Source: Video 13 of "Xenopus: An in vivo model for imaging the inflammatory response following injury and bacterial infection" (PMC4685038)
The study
The authors wound the tail fin of living, anaesthetised Xenopus laevis larvae (stage 46 or older) carrying fluorescent reporters for different myeloid cells, and follow the cells by confocal time-lapse, in clean wounds and in wounds seeded with bacteria.

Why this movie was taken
It is part of the infected-wound experiments. A biopsy punch (0.3 mm in the clean-wound assay) was scraped over E. coli colonies before cutting the fin. The larva is mpeg1:GFP: the zebrafish mpeg1 promoter drives GFP (green) mainly in macrophage-lineage cells. The bacteria carry no stated fluorescent label. Single panel: green is a projection of 10 confocal planes, merged with a grey transmitted-light image. The wound is at the bottom right. One stack every 2 min; the printed clock runs from 120 to 236 min, presumably counted from wounding, though the paper does not say so for this clip. No scale bar is given.

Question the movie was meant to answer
How do the GFP-labelled cells behave (position, shape and movement) near a bacteria-loaded wound and further away from it?

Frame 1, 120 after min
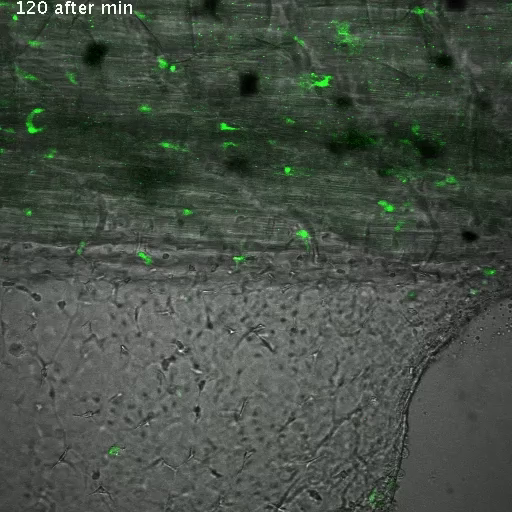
The tail of this Xenopus larva is a core of axial muscle, its fibres running lengthwise, bordered by a thin fin in which two epidermal sheets enclose loose matrix, branched mesenchymal cells and fine vessels. Macrophages patrol such tissue and clear debris and microbes. In other wound studies, damage signals such as hydrogen peroxide and ATP, together with bacterial products, draw in leukocytes, neutrophils usually before most macrophages. The punch carried E. coli into this cut, so the experiment asks whether mpeg1:GFP cells change shape and migrate toward the contaminated edge, and how far away cells respond.

At 120 min, probably two hours after wounding, the fin margin is a smooth, dense rim, suggesting that the epidermis has already contracted around the cut. Recruitment of labelled cells looks limited: most lie over the muscle flank and along its border with the fin, a small cluster sits at the wound margin, a few lie where the wound approaches the muscle, and the intervening fin is nearly empty. Many flank cells are elongated or branched, as tissue-resident macrophages often are, while others are compact. One frame cannot separate residents from arrivals or show movement, and the unlabelled bacteria cannot be located.

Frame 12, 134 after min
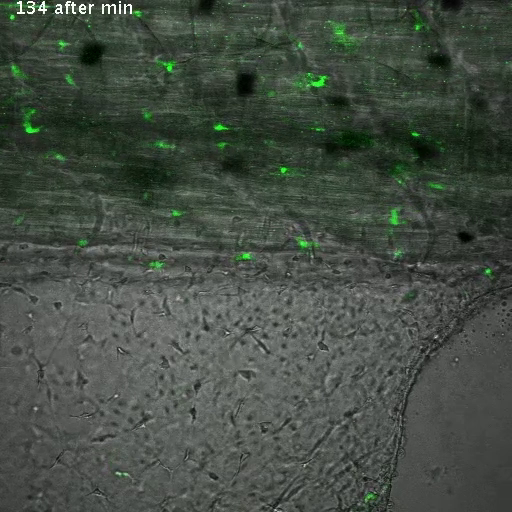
The labelled macrophage-lineage cells are crawling and remodelling, but there is no clear convergence on the contaminated edge. In the muscle flank nearest the wound, one cell first stretches along the fibres, then pulls in and re-extends across them toward the fin, while a fainter neighbour advances to the muscle-fin border. This looks like probing: actin-driven protrusions are probably extended, tested against the fibres and matrix, then retracted or followed. Along that border, one cell creeps in the wound-ward direction and another shifts down beside a vessel-like branch. The lone fin cell travels too, lengthening from a compact shape, but roughly parallel to the wound edge. Several bright flank cells barely move beyond the slight tissue drift, as expected of residents, although one distant cell covers two to three body lengths.

Unlabelled cells behave differently. At least three crawl through the fin on nearly straight wound-ward paths; one covers about five body lengths in 10 min, roughly three times as fast as the labelled fin cell. They are probably neutrophils or other leukocytes. Guidance toward the wound therefore seems already to reach the fin, and the labelled cells, whose number at the margin does not increase, answer it weakly or late.

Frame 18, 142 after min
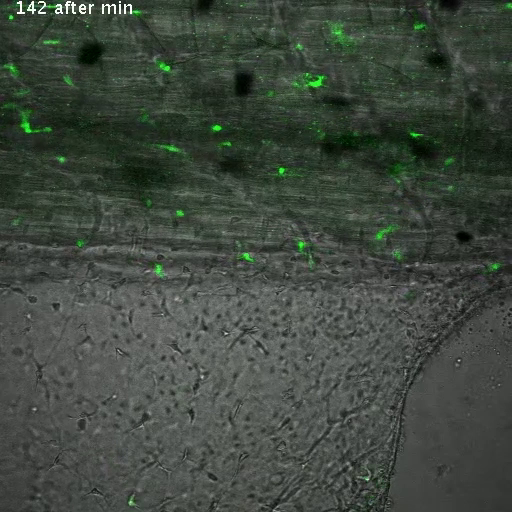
The macrophage-lineage cells keep crawling, each along its own path, and still do not converge on the wound. The probing cell in the nearby flank now commits to a direction: it first extends a process obliquely toward the fin border but away from the wound side, then its body follows, as expected when a front protrusion grips and the rear contracts. At the muscle-fin border, another cell sends a process down beside the vessel-like branch, probably using it as a track. Farther away, several flank cells lengthen along the fibres, suggesting that local tissue structure guides them more than a wound gradient does. The lone fin cell travels quickly, still roughly parallel to the wound edge.

At the margin, the labelled cell stretches along the rim at 138 min, is compact and slightly inside it at 140 min, and by 142 min has become thin and bent, with processes reaching into the fin. It is probably setting off inward; a faint granular signal stays behind in the rim. The dark unlabelled cells in the fin still advance steadily toward the wound, the middle one by three to four body lengths in 8 min. They may be neutrophils, although transmitted light cannot identify them.

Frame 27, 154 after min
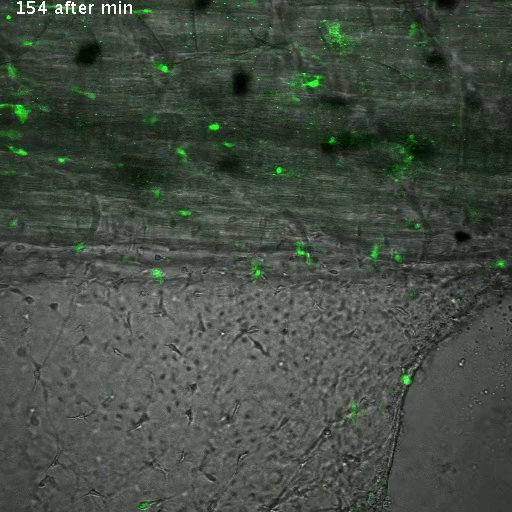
Labelled macrophage-lineage cells are now clearly active at the contaminated edge, though they patrol it rather than simply accumulating. One cell becomes visible just inside the rim at 144 min; a slender unlabelled cell, probably one of those that crossed the fin, touches it at 146 min. The labelled cell then crawls along the rim toward the muscle, and by 154 min is compact and bright against the edge. It may be pausing to engulf debris or bacteria, but no uptake is visible. The cell that was setting off from the margin cluster stretches out, then travels inward and toward the muscle, and by 154 min has spread into several thin processes within the fin.

The probing flank cell has reached the muscle-fin border and stands across it. Farther along, a border cell shifts wound-ward and toward the fin, while the lone fin cell now points a process wound-ward. Distant flank cells remodel too: one retracts a long process and another enters the field. Remodelling far from the wound argues against attributing all motility to infection.

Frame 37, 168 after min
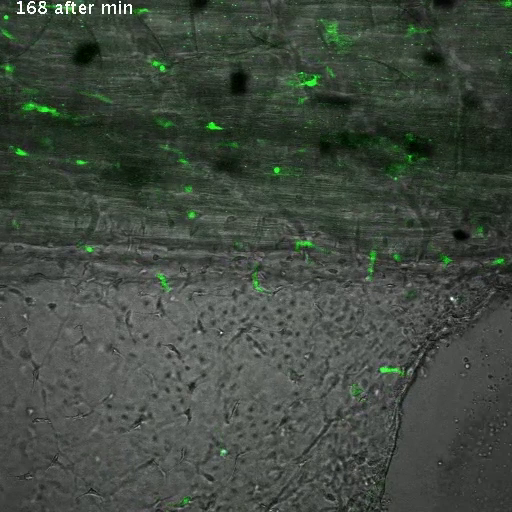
The macrophage-lineage cells now show a modest wound-ward trend, while the cell at the edge loosens its contact with the rim. The compact margin cell stays against the rim for about 10 min, then stretches perpendicular to it and pulls inward, its rear still near the edge. This supports patrol rather than capture, though it could have taken up debris or unlabelled bacteria unseen. Its neighbour steps toward the wound and then back, with little net progress.

Meanwhile, a flank cell close to the wound crawls diagonally to the muscle-fin border on the wound side, mostly after 158 min. The lone fin cell follows its earlier wound-ward process with steady travel, covering about three body lengths. Several border cells lengthen toward or into the fin; the one standing across the border is drawn out until its tip rests well inside the fin. Another cell becomes visible in mid-fin, perhaps rising from a deeper plane, since no path from the muscle is seen.

Farther away, flank cells glide along the fibres, more of them wound-ward than the reverse and against the slight tissue drift. A weak attractant gradient is possible, but fibre guidance could also produce this movement.

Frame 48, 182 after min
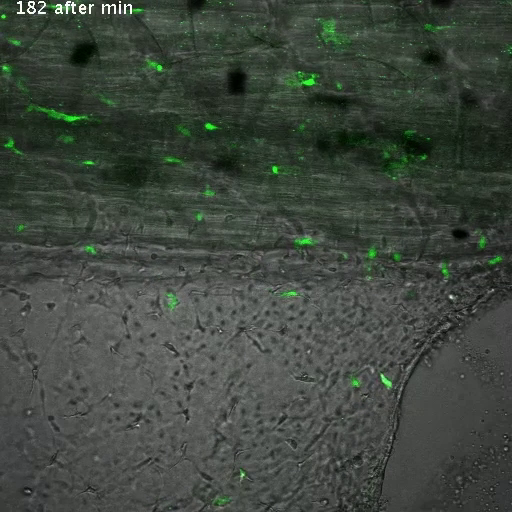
The wound-ward trend among macrophage-lineage cells is now clearer within the fin, although the cells still travel singly. The lone fin cell and the mid-fin cell both advance steadily toward the wound side. A border cell withdraws its trailing process, turns along the muscle-fin edge and moves wound-ward, as expected when its rear detaches and the front takes over. Close to the wound, another comes down beside a pigment cell toward the border.

At the margin, one cell loses contact with the rim, is briefly compact at 174 min, re-extends and finally reorients obliquely, while its neighbour becomes compact. Both remain within a few body lengths of the edge, so local cues may be confining their search. Nearby, a dark unlabelled cell just inside the rim turns smooth and round by about 172 min and then stays put; it may be a leukocyte that has stopped or is dying.

The cell standing across the border instead gathers most of its body on the muscle side, leaving a thinning, beaded process whose tip remains in the fin. Flank cells also diverge, one gliding wound-ward along the fibres and a distant one reversing away. Any attractant therefore probably biases motility without overriding local guidance.

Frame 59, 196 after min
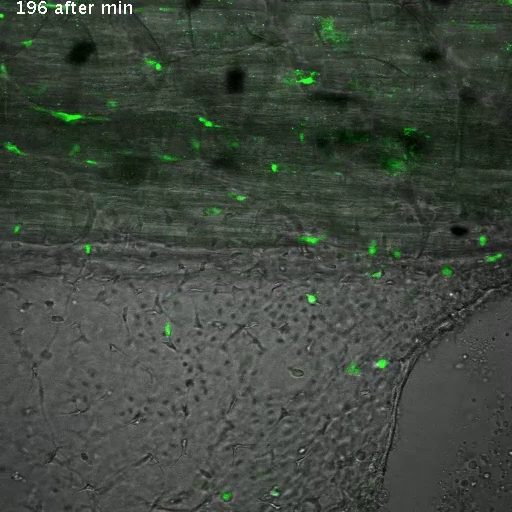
The macrophage-lineage cells in the fin and near the wound begin to shorten and stop. The cell just below the muscle border advances wound-ward, bends by 188 min, and by 196 min has pulled its long body into a compact one that then hardly moves. The rear has probably retracted without a new front forming. Farther out in the fin, one cell keeps crawling wound-ward while its neighbour rounds up nearly in place. Another leaves the border region and moves deeper into the fin without closing on the wound. The border cells nearest the wound, mobile earlier, are now compact and nearly still.

At the margin, the pair shifts toward the muscle, roughly along the rim, and from 188–190 min the brighter cell rounds up against a pale unlabelled body; engulfment is possible, but no uptake shows. An unlabelled fin cell that had been crawling also shortens and becomes smooth, so arrest may not be specific to labelled cells.

In the flank, two neighbouring cells still glide wound-ward along the fibres, as do about a third of the distant cells; the rest mainly remodel. Near the wound, a labelled body forms on the fin side of the border exactly where the tip of the spanning cell's process had stayed. It is either a second cell that the process had touched or a piece left behind.

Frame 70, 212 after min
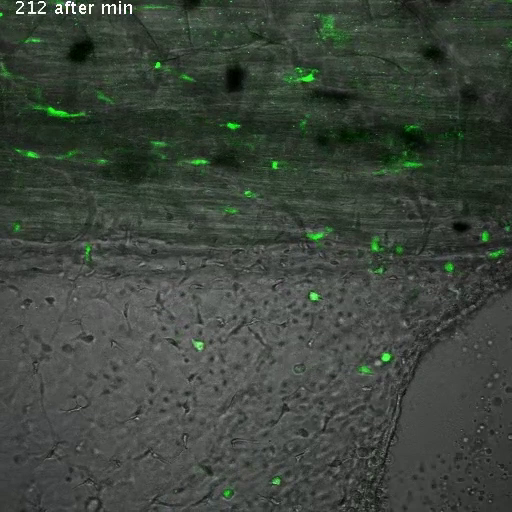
Most macrophage-lineage cells in the fin have now rounded up and stopped, leaving one that still travels. That cell, which had moved deeper into the fin, swings from a crosswise to a lengthwise shape by 206 min, advances wound-ward by two to three body lengths, then turns compact too. It has probably steered by building a new front and pulling in its rear. The two cells deeper in the fin are both round by 208 min, one after drawing in irregular processes, and the rounded unlabelled cell stays where it stopped.

In the flank, several cells still glide wound-ward along the fibres, but among the distant ones almost as many move away. A dim cell that overlapped a stationary bright one appears to emerge beyond it and separate; passage at another depth is more likely than division, as no rounding precedes it. The long distant cell shifts away as it shortens its processes, so direction is not uniform.

At the margin, the bright cell stays rounded beside the pale body, while its neighbour edges closer by less than a body length. No newcomers join them, and border cells near the wound move only with the tissue. This suggests local arrest rather than mass recruitment.

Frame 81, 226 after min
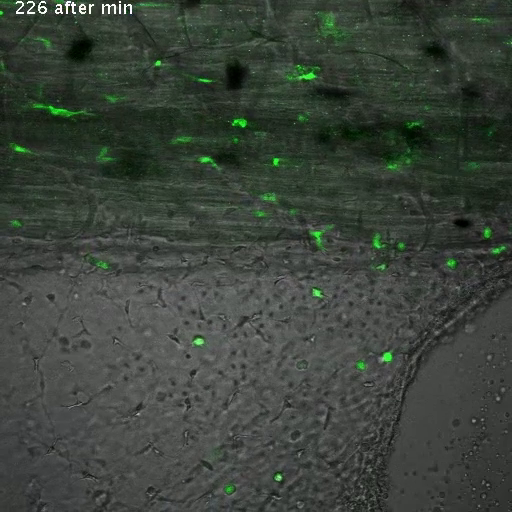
The macrophage-lineage cells divide into two behaviours: those in the flank and along its border away from the wound keep moving, mostly wound-ward, while those in the fin and on the border nearest the wound stay put. Several flank cells glide along the fibres well beyond the tissue drift. One catches up with a slower neighbour until the two overlap or touch, so speed varies even between cells on neighbouring paths. Distant residents, including the long branched cell, hold position, so the bias is not shared by all.

Beside the vessel-like branch far from the wound, a border cell first gathers its body at its fin-side end, then after 220 min swings wound-ward along the band under the muscle. It has probably left one track for another as a new front took over. Nearer the wound, a border cell pushes a process into the fin, but its body does not follow.

At the margin, the bright cell stays compact against the pale unlabelled body, possibly debris or a dying cell; no uptake shows. Its neighbour rounds up, about two body lengths away. No newcomers join them. Two or more unlabelled cells also sit smooth and round in the fin, the one followed earlier still near where it stopped.

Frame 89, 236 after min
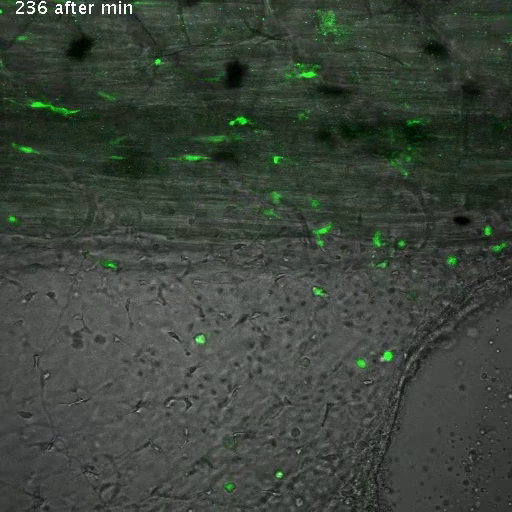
The macrophage-lineage cells keep the same split: those in the fin and at the margin mostly hold still, while flank cells still crawl along the fibres, though not all toward the wound. One dim flank cell glides past a brighter neighbour wound-ward; that neighbour pulls in its bent process, straightens along the fibres and shifts the other way. Opposite moves on adjacent paths suggest that fibres set the axis and any attractant only weakly biases direction. The long distant cell shortens its wound-side process and gathers its mass at the opposite end.

The border cell near the vessel-like branch thins its trailing process as its body advances wound-ward. Nearer the wound, the cell that had reached into the fin draws back muscle-ward by about 230 min, then pushes out a second thin process with a swollen tip toward the same spot by 234 min. It is probably probing repeatedly, still motile although its fin neighbours have stopped.

The margin pair stays rounded and gains no clear companion, consistent with local arrest. One faint cell shifts wound-ward in the deep fin, so not every fin cell is paused.

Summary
Macrophages patrol larval tissue by actin-driven crawling, and wound or bacterial signals can bias their direction. In this movie, the mpeg1:GFP macrophage-lineage cells lay mainly in the muscle flank and along its fin border at 120 min. Until about 142 min they mostly probed tissue and followed fibres or vessel-like tracks, while at least three faster unlabelled cells, probably leukocytes, crossed the fin wound-ward. At 142–144 min the bright margin cell left the original cluster and a second became visible near the rim. The pair patrolled there, and between about 158 and 182 min several fin and border cells advanced singly wound-ward. A modest number gathered in the fin and near the wound-side border, but no crowd formed on the edge.

From about 188 min, fin cells and the border cells nearest the wound shortened and stopped. By 212 min most in the open fin were compact, and by 236 min nearly all were round and still, with fin-cell speed down roughly tenfold from its peak. Flank cells remained elongated and kept gliding along the fibres, mostly but not always wound-ward. Signalling, uptake and bacteria were not visible.

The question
The movie answers this partly. Near the wound, labelled cells arrive singly, patrol, then round up and stay within a few body lengths of the edge: the margin pair is stretched or irregular at 182 min, and both cells are round at 236 min. Rounding also reaches cells well inside the fin (212 and 236 min), so retention at the edge explains only part of it. Farther away, flank cells stay elongated or branched and move along fibres with wound-ward bias: after drift correction, about half of the well-followed flank tracks end more than half a body length wound-ward and very few end the other way. Some distant cells only remodel.

In the study's clean-wound movie, mpeg1-labelled fin cells stay irregular and mobile, but it ends about 185 min after wounding, just as arrest begins here. In its infected lurp:GFP movie, labelled cells mostly stay mobile and line the wound edge. Without a time-matched clean mpeg1 control or visible bacteria, infection cannot be named as the cause.

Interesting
1. Fin cells round up and stop while flank cells keep crawling. They could be full of bacteria, affected by bacterial products, dying, or less supported by loose matrix. One settled by 190 min against a pale unlabelled body and stayed there. Rounding is clear; its cause is not. Labelled E. coli, a death dye, and clean or heat-killed controls would separate these. Continued flank crawling makes a whole-animal failure less likely.

2. Flank cells travel both ways along the fibres, sometimes passing one another. Tissue architecture may set their axis while attractants bias direction. The bias survives drift correction, but it could be a normal headward-tailward preference. The same tracking in unwounded and clean larvae would test it, alongside disruption of the fibres.

3. Unlabelled fin cells round up too. One was followed from crawling, through an elongated shape at 182 min, to a smooth round body by about 208 min, so a focus shift cannot explain it; another near the rim rounded by about 172 min. They may be neutrophils or other leukocytes, so arrest is probably not macrophage-specific, although a few unlabelled cells far out in the fin still move. A neutrophil reporter plus a death dye would identify them.

